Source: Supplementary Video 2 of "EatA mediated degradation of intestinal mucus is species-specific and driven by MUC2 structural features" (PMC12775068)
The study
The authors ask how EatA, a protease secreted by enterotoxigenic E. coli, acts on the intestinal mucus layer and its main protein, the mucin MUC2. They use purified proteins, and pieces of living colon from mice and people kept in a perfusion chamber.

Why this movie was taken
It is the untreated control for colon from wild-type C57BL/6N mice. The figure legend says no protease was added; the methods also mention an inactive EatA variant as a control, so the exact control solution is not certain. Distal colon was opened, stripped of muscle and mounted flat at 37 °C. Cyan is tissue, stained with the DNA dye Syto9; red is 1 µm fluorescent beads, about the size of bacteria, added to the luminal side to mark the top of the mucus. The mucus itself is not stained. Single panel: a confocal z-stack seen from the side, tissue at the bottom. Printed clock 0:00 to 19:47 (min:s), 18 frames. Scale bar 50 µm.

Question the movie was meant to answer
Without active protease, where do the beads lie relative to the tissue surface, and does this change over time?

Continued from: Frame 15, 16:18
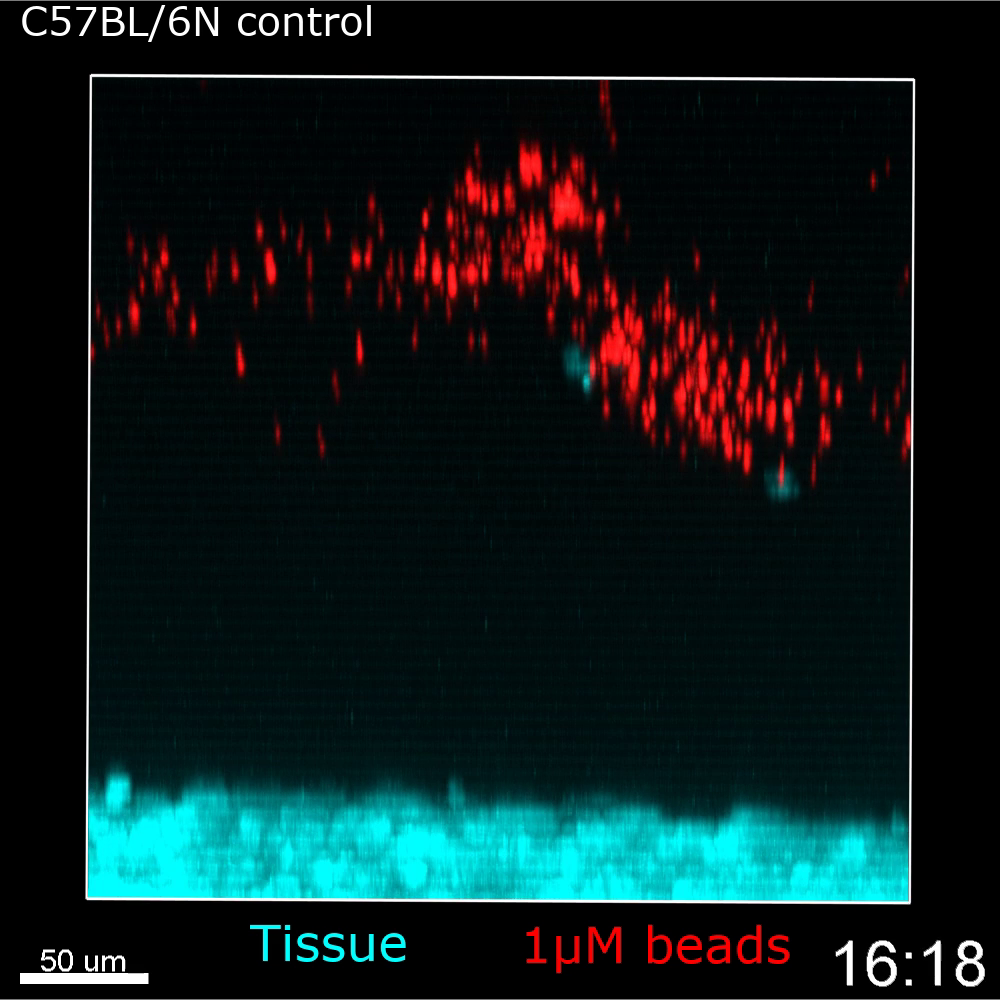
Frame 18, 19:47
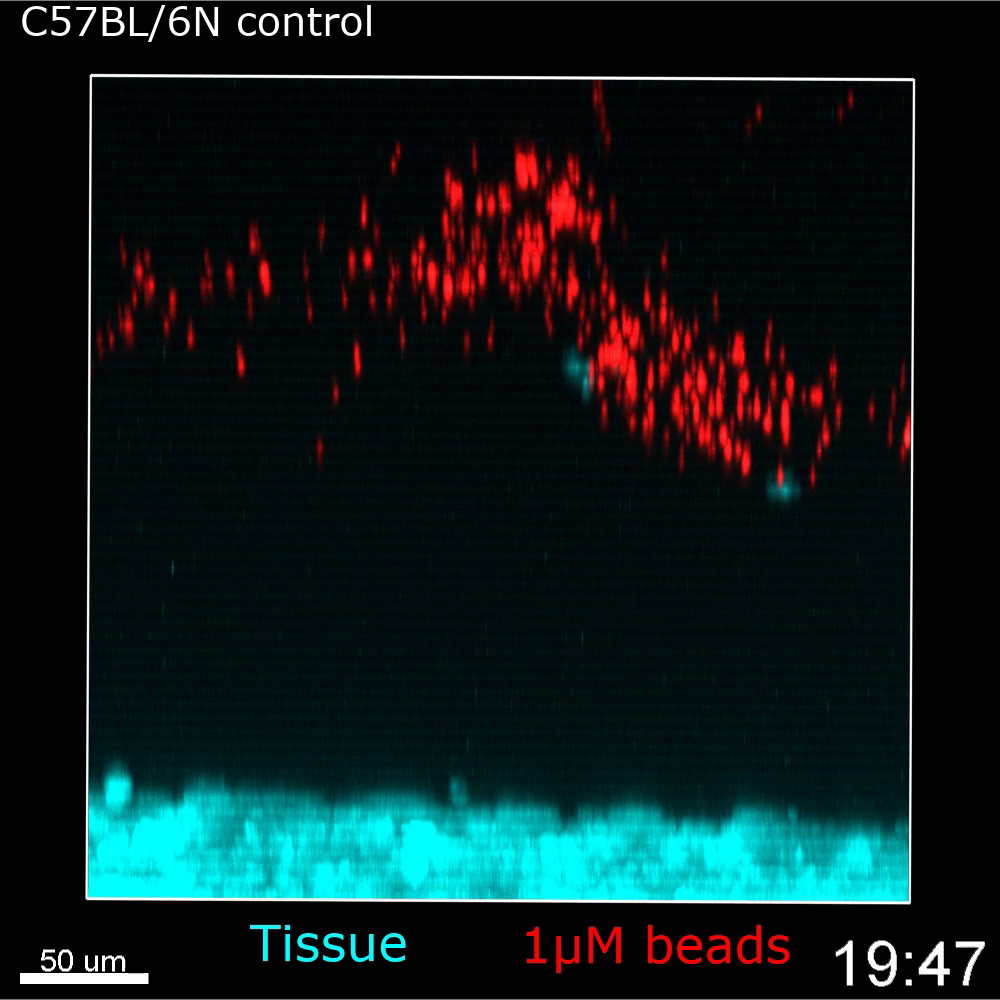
The mucus barrier still excludes the beads as the movie ends, and the depth of its clear layer barely changes, by about 1 µm. The mucosa has stopped rising and holds level or sinks by under 1 µm, while the shed bodies and central bead clusters settle by roughly 1 to 2 µm, close to what can be resolved. The flank mucus keeps sagging, its upper beads dropping about 3 µm and shifting about 2 µm outward with their arrangement preserved. A soft gel slowly relaxing would explain this; small losses at its luminal side cannot be excluded. One of the lowest flank beads fades from view, probably by leaving the imaged depth, and none reaches the epithelium. The bright surface cell stays attached but is now a rounded body standing about 10 µm above its neighbours, so shedding remains plausible.

Roughly 115 to 120 µm stays bead-free beneath the lowest central material, against about 75 to 80 µm beneath it at the start, despite the late narrowing. Without active EatA, this explant's mucus therefore keeps bacteria-sized particles out for nearly 20 minutes. The early expansion still cannot be assigned to secretion, swelling or lifting, because MUC2 is unstained.

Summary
Goblet cells secrete MUC2, which expands into a gel net; in mouse distal colon, other work shows that the attached inner layer is devoid of bacteria [PMC3398881]. Here the mucus is unstained, so the gap below the beads indicates the barrier.

At 0:00 the centre of the lowest shed body sits about 85 µm above an intact epithelium. By 2:21 this distance deepens to about 120 µm, mainly because the mucosa sinks, then reaches roughly 130 µm by 5:50 as widening slows. Central bead clusters and shed bodies keep their arrangement, and most flank beads rise with them, so a connected gel probably holds them; only a few upper beads move freely. From then to 12:49 the gap narrows slightly, to about 127 µm. A further tissue rise trims it to about 123 µm by 16:18, and it holds near 122 µm to 19:47, while the flank gel sags by a few micrometres.

The fast, decaying expansion suggests mechanical relaxation or swelling after mounting more than steady secretion, which grows mouse mucus by only about 2 µm per minute [PMC11045866]. Partial lifting of the mucus remains possible. At the end, the barrier still excludes beads.

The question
Without active protease, the beads stay far above the tissue and none visibly reaches the epithelium. Measured to the centre of the lowest shed body, the space grows from about 85 µm at 0:00 to about 130 µm at 5:50 and is about 122 µm at 19:47. The movie clearly answers where the beads lie and that the gap changes in this explant: it widens early, then narrows slightly. The early widening far exceeds the roughly 5 µm spacing of the optical sections; the late narrowing, spread over 14 minutes, is less certain.

It only partly explains why. The mucus is unstained, tissue movement contributes much of the change, and the exact control solution is uncertain. In two other explants of this study, treated wild-type colon and the MUC2+/Muc2-/- control, the mucosa also moves early, but upward by about 4 to 8 µm per time point over the first few minutes. Early movement is therefore probably a settling or focus effect common to these preparations. One explant also cannot show variation, or what EatA does.

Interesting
1. The mucosa creeps sideways beneath the gel. From 2:21 to 12:49 the epithelial surface shifts about 8 to 12 µm, while the shed bodies shift only 1 to 2 µm. The gel may shear, or slip where it is partly detached. Confidence in the relative motion is moderate; in slip, low. Labelled MUC2 plus beads at several depths would distinguish them.

2. A narrow column of beads persists above the central peak from 0:00 to 19:47, while isolated luminal beads come and go. It may mark a tethered mucus strand. Confidence is low because axial blur elongates beads. Lectin staining and gentle flow could test this.

3. A Syto9-bright cell appears at the epithelial surface between 11:39 and 12:49, then rounds up and protrudes about 10 µm by 19:47; a second, fainter one sharpens over the same period. They may be starting to shed or losing membrane integrity, but brighter dye or sideways movement into view could contribute. Neither detaches. Confidence in shedding is low to moderate. A membrane-impermeant dye, a caspase reporter and longer imaging would help.

